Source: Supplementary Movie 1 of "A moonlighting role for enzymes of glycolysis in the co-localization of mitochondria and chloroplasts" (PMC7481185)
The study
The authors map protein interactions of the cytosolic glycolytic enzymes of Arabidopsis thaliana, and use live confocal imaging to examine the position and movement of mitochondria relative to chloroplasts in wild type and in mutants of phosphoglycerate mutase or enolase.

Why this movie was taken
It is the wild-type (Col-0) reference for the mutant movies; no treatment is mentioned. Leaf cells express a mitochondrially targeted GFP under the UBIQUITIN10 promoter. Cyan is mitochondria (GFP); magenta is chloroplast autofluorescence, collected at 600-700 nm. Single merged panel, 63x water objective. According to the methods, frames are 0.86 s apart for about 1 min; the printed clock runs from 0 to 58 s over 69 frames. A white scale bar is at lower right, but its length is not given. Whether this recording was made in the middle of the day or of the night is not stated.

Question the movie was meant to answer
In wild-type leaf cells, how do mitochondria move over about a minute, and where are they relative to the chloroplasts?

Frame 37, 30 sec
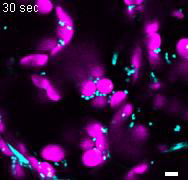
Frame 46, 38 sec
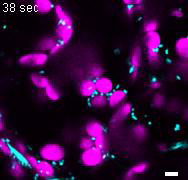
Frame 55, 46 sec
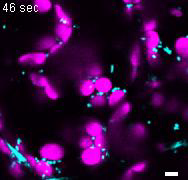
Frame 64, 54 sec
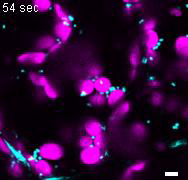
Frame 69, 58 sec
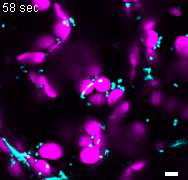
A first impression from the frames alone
A compact bright mitochondrial signal draws out into a chloroplast-long hooked thread. Seen: a bright GFP body sits at the chloroplast edge from about 50-51 s, extends across the face from 55 s and is a thin, hooked thread at 56-58 s, while nearly all other mitochondria in the field are puncta or short rods. It lies along the path another mitochondrion took over this face at 33-47 s. Established: plant mitochondria can form thin tubules, and myosin moves them on actin. Inference: one mitochondrion may be stretched between an anchored end at the chloroplast edge and a motor, or a compact clump may be paying out in file along a track. Persistence over several frames argues against pure scan smear. The movie ends before the thread retracts or breaks.

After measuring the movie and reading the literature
Mitochondrial clump strings out over a chloroplast
In one event, in the last three seconds of the wild-type movie, a bright mitochondrial clump at a chloroplast's edge lengthens into an uneven line 5 to 9 micrometres long across the chloroplast; the lengthening is real and of a familiar kind, but the movie cannot tell one stretched mitochondrion from several in a row.

What could not be tested comes first: one recording, one optical plane, one mitochondrial label and 188 x 180 pixels cannot show whether the thread is a single matrix or several mitochondria in file, nor what moves it.

The change of shape is real, in one event. A compact bright body at the lower left edge of a central chloroplast, at most 5 px long in f60-65, becomes a line of 5.5 um at f66, 7.2 um at f67-68 and 8.8 um at f69, using the 5 um bar of Fig. 6a. Frames are not duplicated, drift is negligible and the chlorophyll signal is steady.

Evidence on the mechanism is divided. From f65 to f67 green in a fixed box rises 58-63%, against 13% in the rest of the field, so material seems to enter the plane or join. The hook begins as a separate faint blob and the lower end shifts, so it was not shown to be anchored. The line is uneven and falls into two pieces at threshold 90 in f69. Against this, from f67 to f69 the signal is level or falls while the line lengthens 23% and narrows slightly, which suits stretching; and a nearby clump lengthened from 2.2 to 6.4 um by f18 with its signal unchanged (ratio 1.08). Width is at the resolution limit and decides nothing. I favour several, or one already beaded, stringing out along a track and into focus (58%), over one stretched body (25%) or an end-on tubule tilting (15%).

One earlier punctum followed the same path at f40-46. The tip's 1.4 um/s is within the range reported for plant mitochondria. Actin and myosin are inference.

Such lengthening is not special here. An automatic test gave 18 hits in this movie, 6 in pgam1/2 and none in enolase, though hits include joins and repeats, and the enolase movie has a thin strand below the length limit. No genotype claim follows.

The paper prints the thread, unmarked, in Fig. 6a; the text and captions I read do not discuss it. Supplementary figure images could not be opened. PMC4585081 already describes stretched and beaded Arabidopsis mitochondria that break and snap back. What remains new is one truncated example over a leaf chloroplast. A z-stack with matrix photoconversion would settle it.

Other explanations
1. One mitochondrion stretched by a motor against a holding point (about 25%). For: the f67-69 signal and width, and the dim middle at f69. Against: the f65-67 rise, the separately appearing hook and a lower end that shifts 3 px, about 1.2 um. A holding point was not shown.

2. A long mitochondrion seen end-on that tilts into the focal plane (about 15%). For: a bright compact spot, and brightness rising as it lengthens to f67. Against: the tip still moves on at f68-69 without a signal rise. No z-stack, so not excluded.

3. Scan smear, frame fault, drift or chloroplast bleed-through (about 2%). Against: four frames of changing shape, no duplicates, drift 0.2 px or less, steady chlorophyll signal, GFP-channel structure.

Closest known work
PMC4585081 (opened in parts), nearest: mito-GFP Arabidopsis mitochondria, wild type included, stretch, show thin regions (matrixules) and beads-on-a-string, break and snap back, linked to ER rearrangement; motility 1.5 +/- 0.4 um/s. Same: organism, kind of label, forms and speed range. Differs: seedling cells, often dark-grown, hypoxic or fission-impaired, with ER imaged. Left as new: only one unreported example over a leaf chloroplast.

PMC7935954 (opened by keyword): directional movement of mitochondria during association with chloroplasts in Arabidopsis mesophyll, with F-actin imaging; the passages returned describe no lengthening.

PMC4713473 (opening only): outer-membrane protrusions; here the label is a mitochondrially targeted GFP.

PMC13042555 (opening only): high-light elongation in epidermis, not mesophyll.

PMC10095876 (opening only): mitochondrial encounter networks in hypocotyl.

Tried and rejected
My first account said that signal was not conserved. A fixed-box check with the rest of the field as control shows this holds only to f67; from f67 to f69 it is level or falls, so I lowered the best explanation and raised the stretching rival.

Thinness as evidence of stretching: rejected, width is at the resolution limit. Length comparison in pixels with the scale bar left in: replaced by a masked one in micrometres. F69 length of 27.6 px: rejected, it includes a stationary spot near (93,80). Duplicates and drift: none. Checking a detector hit at f53 near (155,50) by eye: clustered puncta, not a clean thread, so the 18 hits overcount.

